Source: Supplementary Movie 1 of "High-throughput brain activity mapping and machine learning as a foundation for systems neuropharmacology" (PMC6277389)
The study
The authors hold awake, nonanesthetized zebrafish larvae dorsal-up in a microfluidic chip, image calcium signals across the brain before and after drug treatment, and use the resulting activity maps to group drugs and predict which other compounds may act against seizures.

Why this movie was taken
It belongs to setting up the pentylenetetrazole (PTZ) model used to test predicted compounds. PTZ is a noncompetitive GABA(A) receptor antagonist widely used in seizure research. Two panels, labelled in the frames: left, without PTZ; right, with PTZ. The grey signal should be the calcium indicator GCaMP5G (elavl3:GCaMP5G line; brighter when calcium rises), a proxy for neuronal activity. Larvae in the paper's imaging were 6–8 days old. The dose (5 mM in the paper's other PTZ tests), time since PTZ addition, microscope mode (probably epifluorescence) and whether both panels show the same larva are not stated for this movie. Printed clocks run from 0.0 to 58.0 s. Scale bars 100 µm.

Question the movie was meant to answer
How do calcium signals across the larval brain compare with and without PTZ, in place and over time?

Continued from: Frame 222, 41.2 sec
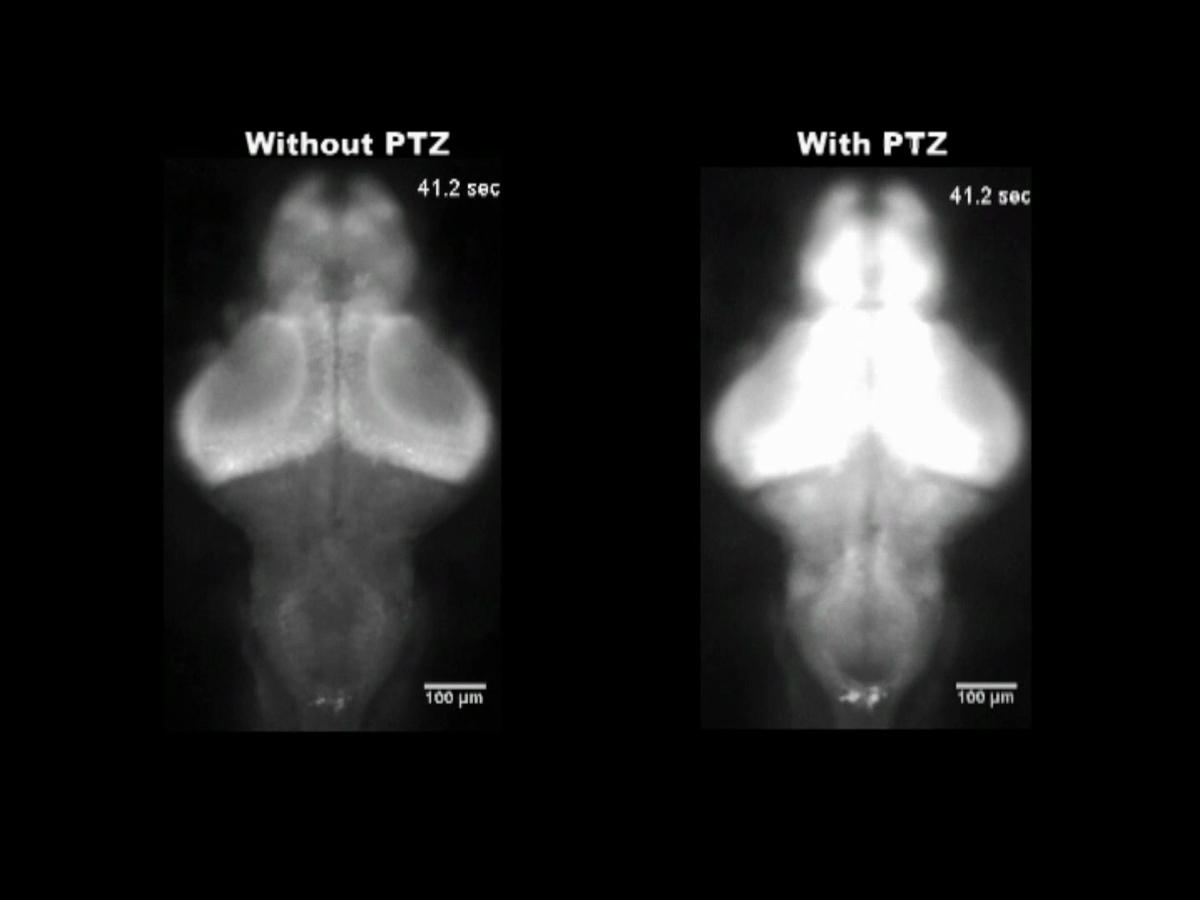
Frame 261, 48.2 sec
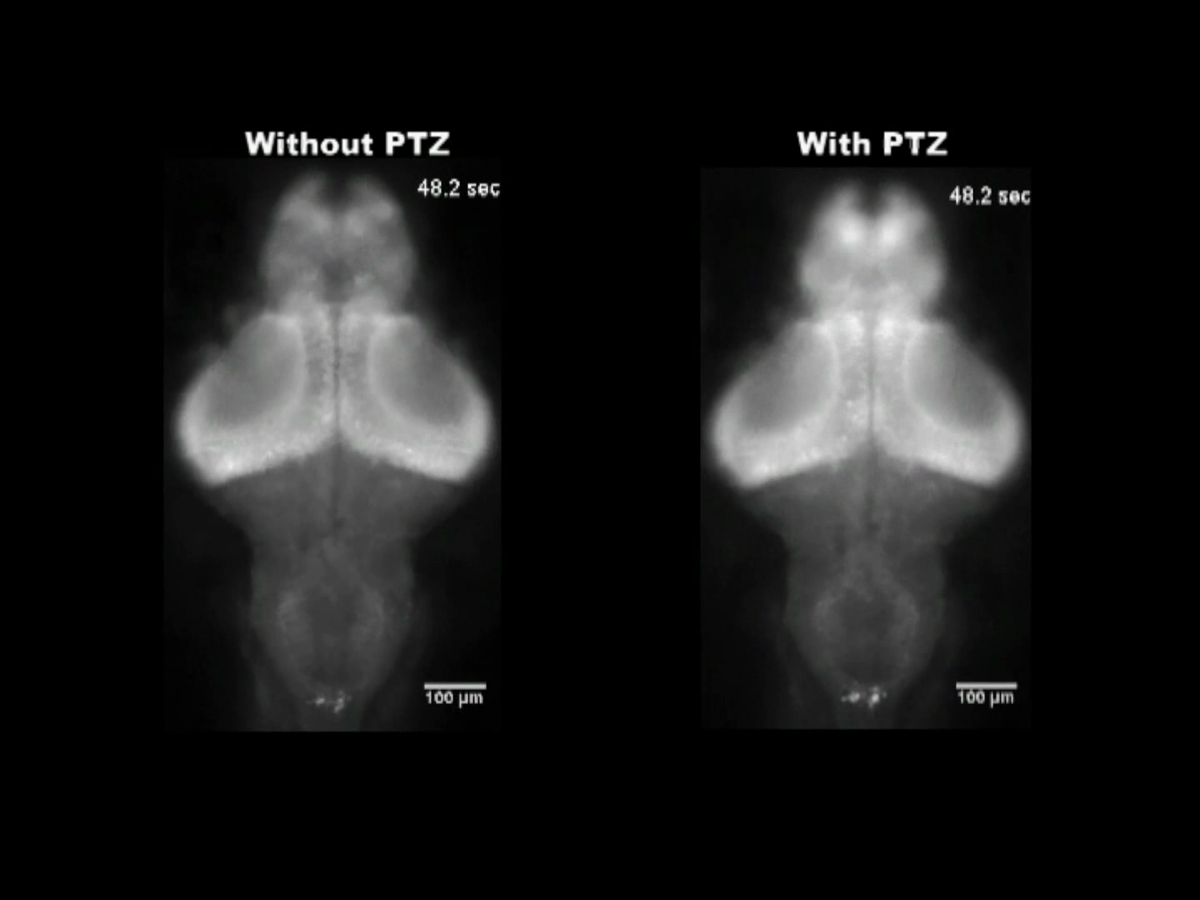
The PTZ brain shuts down its fourth discharge from the hindbrain and tectum forward, leaving the forebrain last to recover. First the telencephalic activity spreads: by 42.4 s GCaMP5G saturation reaches farther toward its front, so this region was still recruiting neurons while the outer tectal neuropil was already falling. The rows beside the hindbrain midline stay distinct to about 44.8 s, then fade. The posterior tectal cell layers leave saturation around then, and the front inner tectum follows by about 46 s.

Two patches in the front telencephalon stay clipped to about 47 s and remain raised at 48.2 s. Their late recovery fits their late recruitment, as if each region runs down on its own schedule through potassium currents, synaptic depression or residual inhibition, although higher indicator expression there could prolong it. The tectum stayed saturated longer than in the third discharge, but the second lasted nearly as long without this forebrain takeover, so the forebrain need not be what prolongs it. Small rises of a few percent in one lobe's neuropil at 43.0 and 44.8 s, and in the other near 46 s, die out. The untreated brain stays nearly steady.

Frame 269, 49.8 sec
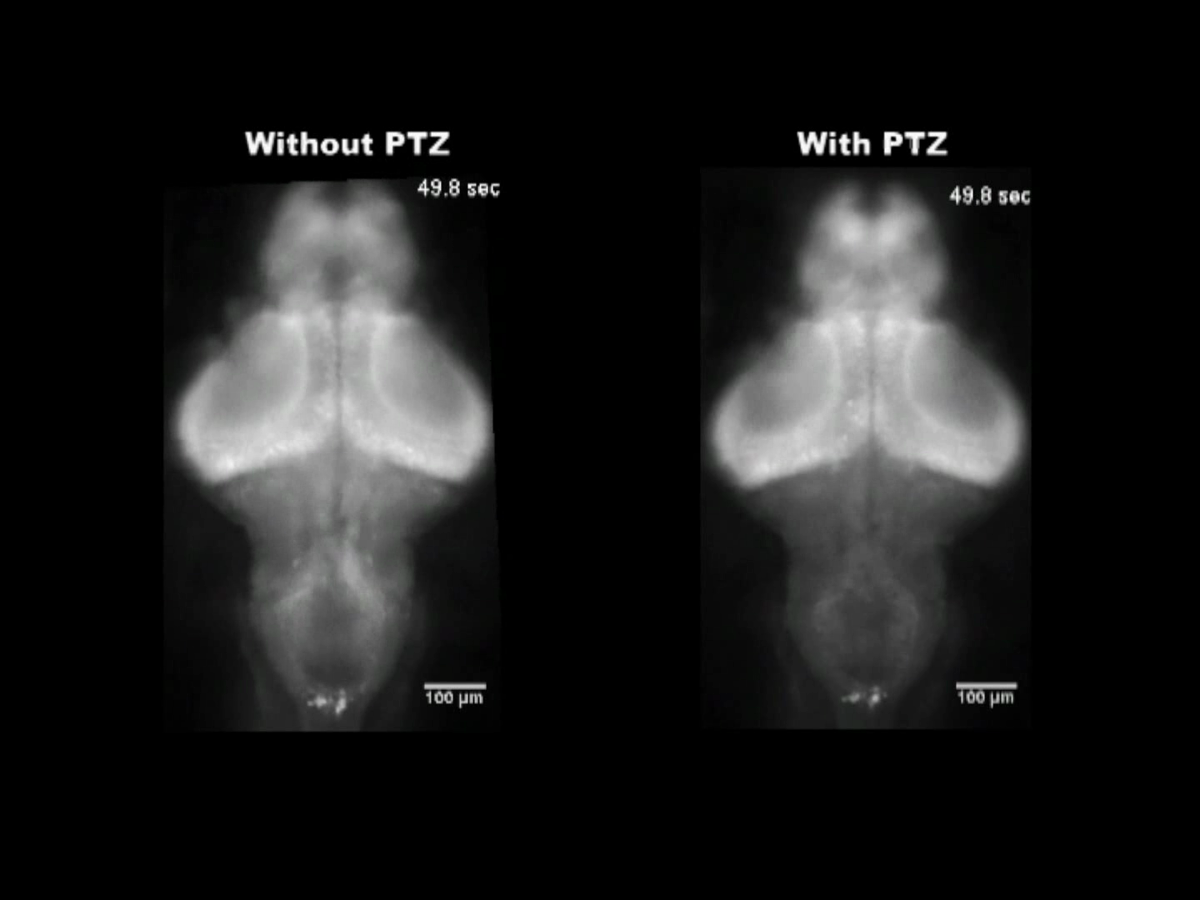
The untreated brain produces its second broad burst, in much the same regions as the one at 10.2 s and probably tied to an attempted swim or turn. Between 48.2 and 48.6 s GCaMP5G rises across the cerebellum and medulla, most clearly in two strands converging on the hindbrain midline and a few discrete cells beside them. Both tectal neuropils also brighten. This time the image border tilts, which suggests the larva moved and was realigned, so a shift in focal plane could contribute, but the strong rise in hindbrain strands fits real firing of motor pathways.

Unlike the PTZ discharges, this burst does not saturate the tectum. It also differs from the first burst: that one was symmetric and halved within about 0.6 s, whereas now one hindbrain strand is brighter than the other and the signal fluctuates with little loss to 49.8 s, as repeated attempts to turn would produce. With GABAergic inhibition intact, many regions can evidently be active together without runaway excitation, so hindbrain recruitment alone does not mark a seizure.

The PTZ telencephalon keeps recovering, with its front patches dimming. A faint haze in one tectal neuropil, about 12% above its level at 49.4 s, may be returning local activity.

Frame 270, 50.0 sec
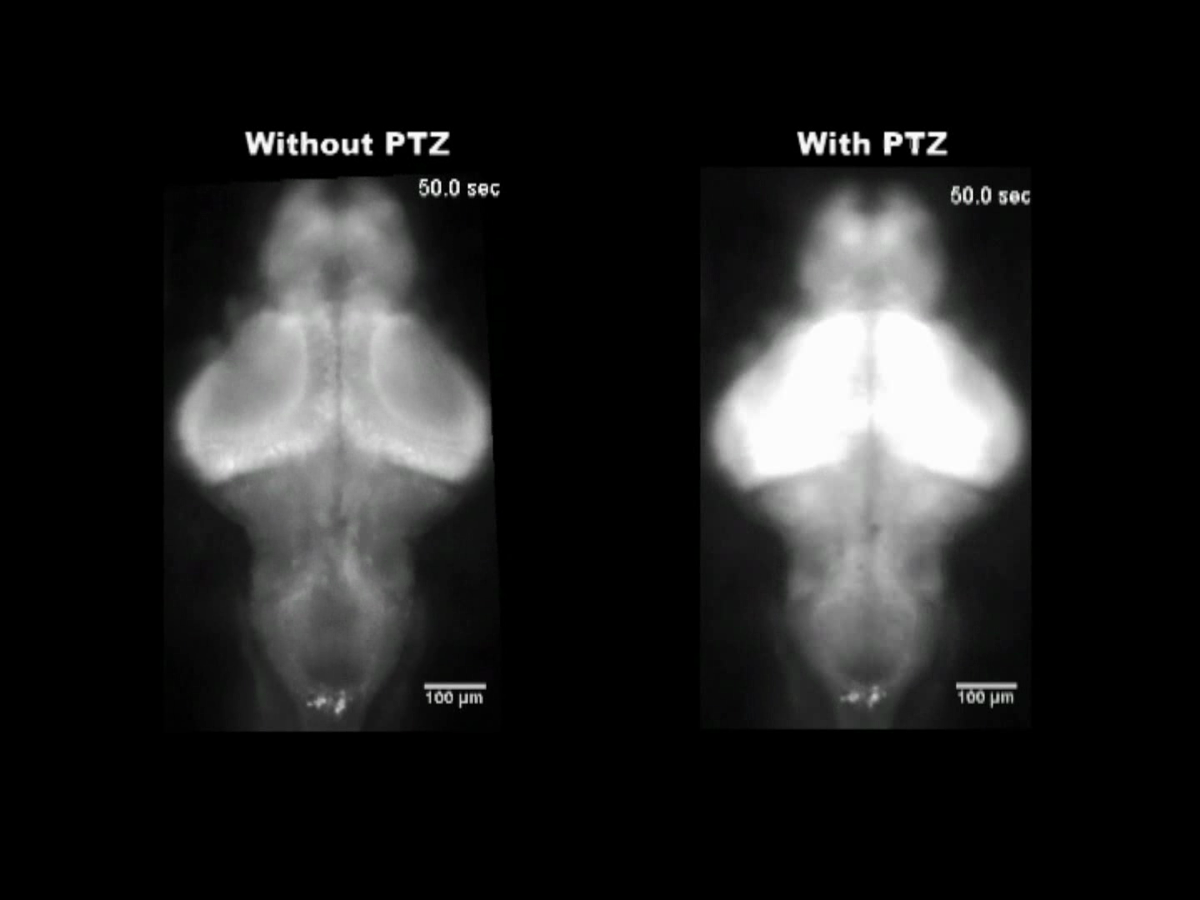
The PTZ brain fires a fifth generalized discharge, about 11.4 s after the fourth generalized. Within 0.2 s GCaMP5G saturates the inner and posterior tectum and much of the neuropil in both lobes, and the paired cerebellar patches, midline hindbrain strands and lateral medulla brighten on both sides. The faint haze at 49.8 s lay in one lobe's neuropil, so it was probably early local excitation, although a hidden source could have driven both steps.

The forebrain rises only modestly, even though its front patches had not fully recovered. Its circuits may still be depressed from their late recruitment, or they may again need seconds of sustained drive; a delayed rise would favour the second.

Onset intervals of about 14, 10, 11 and 11 s now suggest a fairly regular cycle, probably set by recovery from after-discharge depression. The untreated brain's burst fades slightly in the hindbrain strands without spreading, consistent with intact inhibition containing it.

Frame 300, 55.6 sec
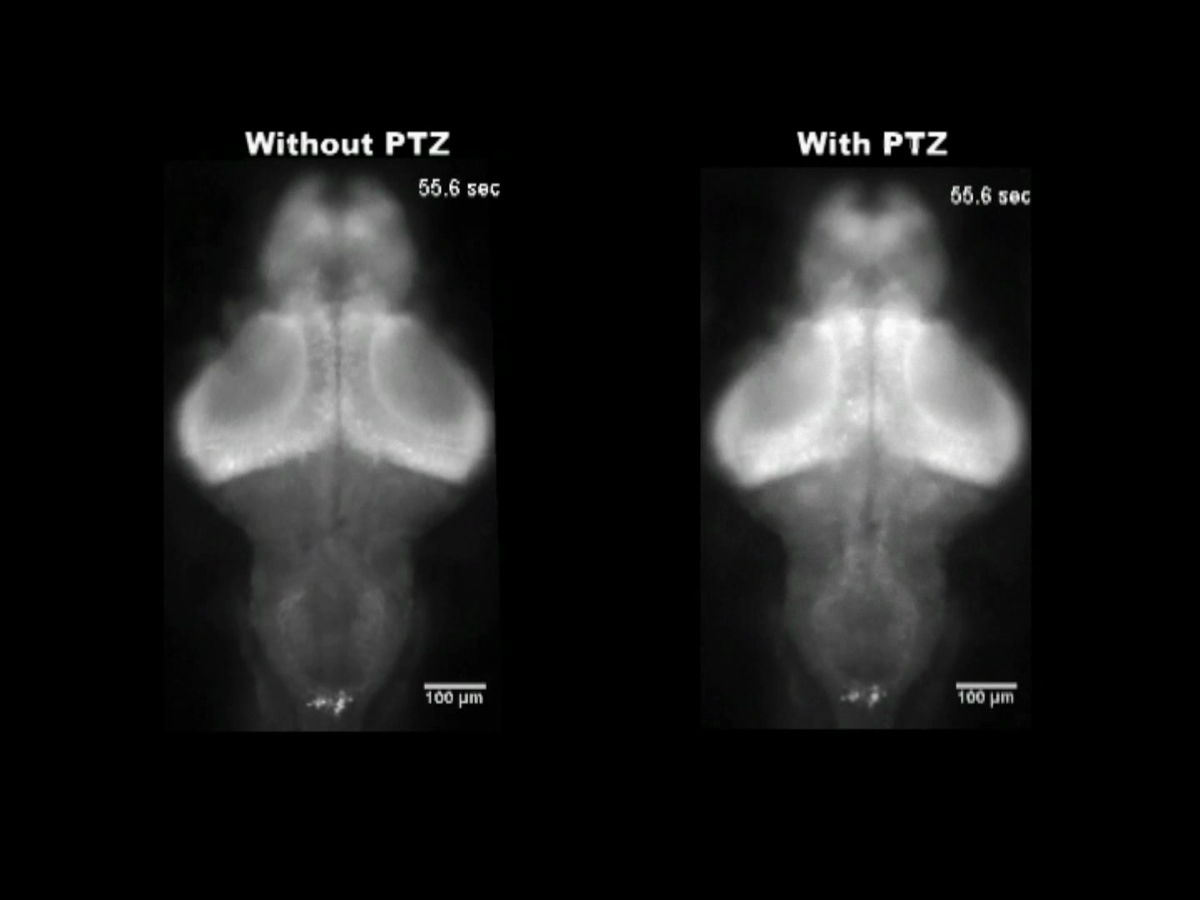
The PTZ brain runs down its fifth discharge without the delayed forebrain takeover seen in the fourth. The front telencephalic patches stay raised to about 51.8 s and then dim, although the inner tectum remains saturated past the 2.6 s delay at which the forebrain joined before. Sustained tectal firing is therefore not enough to recruit the forebrain, which fits circuits still depressed from their late discharge, or weaker drive this time. The cerebellum and lateral medulla brighten again on both sides at 52.8 to 53.0 s, about 3 s after onset, much like the late hindbrain volleys in earlier discharges. The inner tectum leaves saturation soon after, by about 54 s, sooner than in the fourth.

The order of tectal recovery repeats: GCaMP5G falls first in the outer neuropil, and the front inner tectum clears last. Recovery stops short, however. From 55.4 s the front neuropil of one lobe and the cerebellum on both sides start to rise again, by about 10% at 55.6 s, so new firing begins before calcium clearance is complete.

In the untreated brain, the hindbrain strands fade mostly by 51.8 s and the neuropil darkens. The burst thus ends within a few seconds, as expected if intact inhibition limits it, though return of the larva's posture may contribute.

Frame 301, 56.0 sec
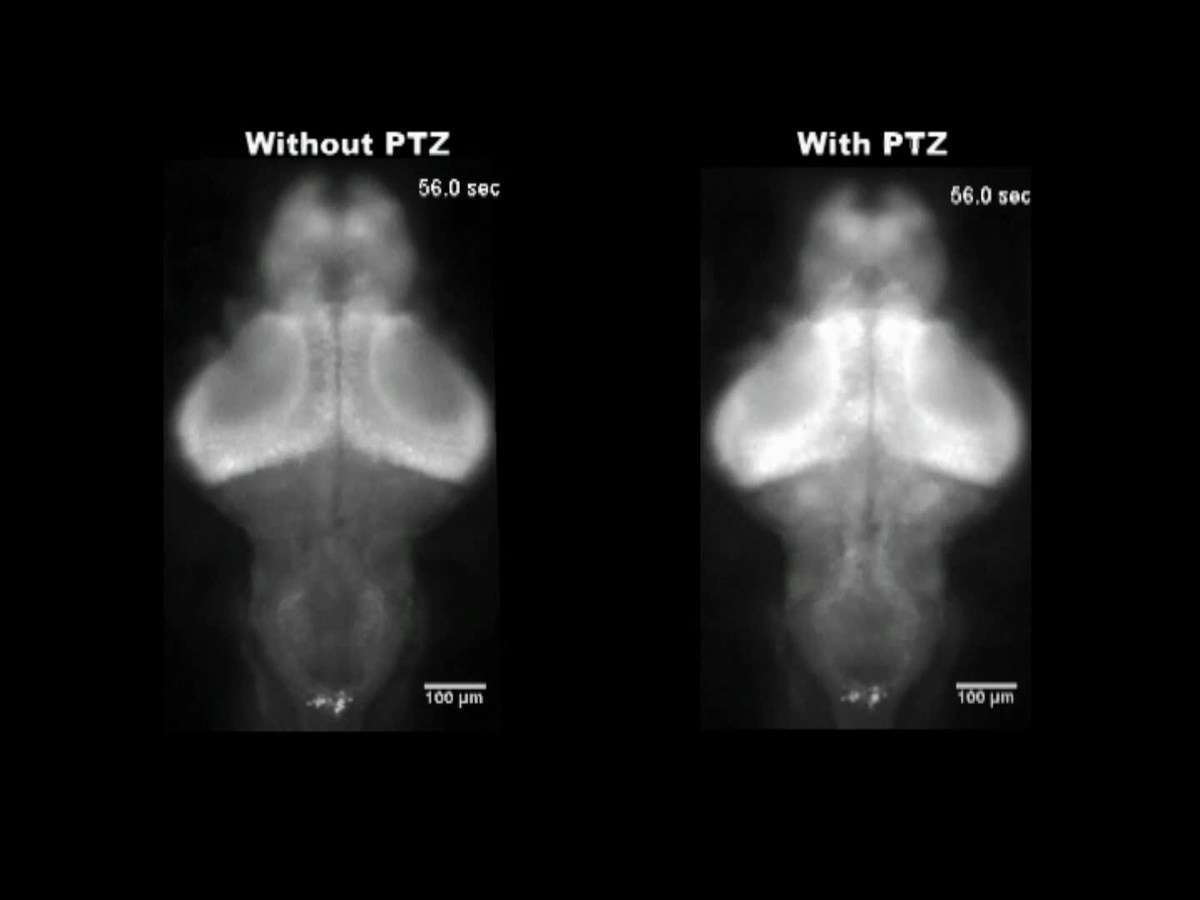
The renewed firing in the PTZ brain builds into a broader burst before the fifth discharge has cleared, about 6 s after that one began. From 55.6 to 56.0 s GCaMP5G rises in both tectal lobes, pushing the front inner tectum and much of the posterior cell layers back to near saturation. The paired cerebellar patches brighten by about 20% and the strands beside the hindbrain midline by about 15%. The telencephalon and the caudal spots change little, so a lamp fluctuation is unlikely.

Because the front neuropil of one lobe and the cerebellum were already rising at 55.4 s, this burst gathers over about 0.6 s, more slowly than the full discharges. It probably uses the same pathways but recruits them more weakly: the outer neuropil stays well below clipping and the hindbrain rises only moderately. Synapses still depressed, or potassium currents still active, could limit a network firing this early. It may be an afterdischarge, like the renewed firing suspected in the second discharge, or the start of a sixth. Either way, the roughly 11 s cycle is not a strict refractory period. The untreated brain stays steady.

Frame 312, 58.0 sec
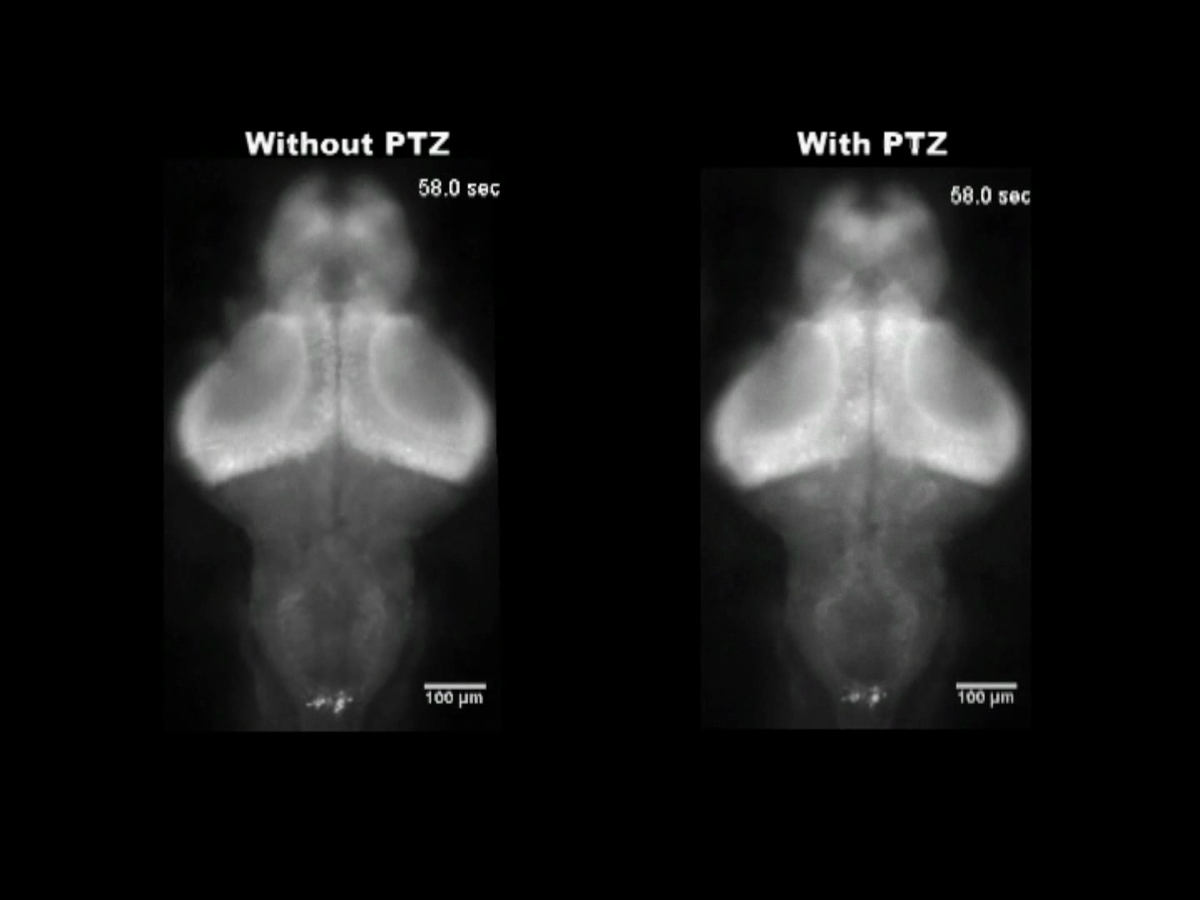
The early burst in the PTZ brain fades over about 2 s instead of growing into a full discharge, so it was probably an afterdischarge of the fifth rather than a sixth. GCaMP5G stays high in the tectum to about 57.0 s, then falls steadily. The strands beside the hindbrain midline are back to their level before the burst by about 57.4 s but are still above rest, and the front inner tectum and a faint cerebellar patch remain raised at 58.0 s. The telencephalon never joins. Recruiting both lobes and the hindbrain is therefore not enough to sustain firing. Synaptic depression or potassium currents left over from the fifth discharge probably cut it short, although weaker initial drive could also explain this.

The untreated brain stays steady. Across this recording, it contained two broad bursts and several small tectal patches, whereas the PTZ brain repeatedly discharged through tectum and hindbrain, with clear forebrain takeover only once. That pattern fits lost GABA(A) inhibition, with intrinsic depression ending each discharge without preventing the next.

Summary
In the larval brain, GABA(A) inhibition normally keeps excitation local and brief; PTZ blocks it. Both brains brightened evenly by about 20% at 0.2 s, probably from illumination or display settling rather than neural activity. The PTZ brain then fired five generalized discharges, visible at 2.8, 17.0, 27.4, 38.6 and 50.0 s. Each reached both tectal lobes, the cerebellum and the medulla within about 0.2 s, so spread was probably synaptic. GCaMP5G took seconds to fall, usually first in the outer tectal neuropil and late in the front inner tectum, and the cerebellum and lateral medulla often brightened again 2 to 3 s after onset. Between discharges, local tectal activity either died out (8.0, 10.0 and 11.2 s) or generalized (27.2 and 38.4 s). The telencephalon was clearly taken over once, at 41.2 s, and was still raised at 48.2 s. A weaker burst, building from 55.4 s, faded by about 58 s. Potassium currents or synaptic depression probably ended the discharges. The untreated brain produced two broad, contained bursts, at 10.2 and 48.6 s, and several small tectal patches.

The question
The movie answers this partly: the contrast between the two recordings is clear, but its cause is not proven. With PTZ, calcium signals rose in repeated, near-synchronous discharges about 10 to 14 s apart, strongest in the tectum, with hindbrain recruitment each time and clear forebrain takeover at 41.2 s. Without PTZ, two bursts recruited hindbrain and tectum together, but neither saturated the tectum and each faded within a few seconds. PTZ therefore changes how strong, long and frequent the activity is more than which hindbrain and tectal regions can fire together. In other larvae, untreated peaks shared by these regions accompany large tail movements, and PTZ raises caudal activity more than telencephalic activity (PMC5465210), in line with this movie. The frames at 2.8, 17.0, 27.4, 38.6 and 50.0 s show the difference best; 0.0 and 38.2 s show that between discharges the brains can look similar. Clipping hides peaks, 0.2 s spacing hides most origins, and one recording per condition cannot exclude individual variation or movement.

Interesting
1. The forebrain joined the fourth discharge 2.6 s after the tectum and recovered last. In another PTZ study, the telencephalon initiated discharges (PMC6424556), so the order here is unusual and suggests the forebrain can have its own seizure threshold. The late recruitment is clear, but the explanation is tentative because it happened once. It need not prolong discharges, since the second lasted nearly as long without it. Fast volumetric imaging, with the telencephalon silenced optogenetically, could test it.

2. Visible starting sites varied: posterior in one tectal lobe at 27.2 s, front inner neuropil at 38.4 s, while patches at 8.0 and 10.0 s stayed contained. Ignition may depend on how far the network has recovered rather than on one fixed focus. I am moderately sure of the sites, but deeper triggers could be hidden. Light-sheet imaging, with local optogenetic stimulation at different delays after a discharge, could separate these.

3. The untreated bursts at 10.2 and 48.6 s used the same regions, but the first was symmetric and brief while the second engaged hindbrain strands unequally and coincided with apparent movement. They could be an attempted swim and an attempted turn that intact inhibition contained. Confidence that the bursts are neural is fairly high, because the first came without visible displacement; confidence in the behaviours is low. Tail motor-nerve recordings in paralysed larvae, with a calcium-insensitive reference fluorophore, could test this.

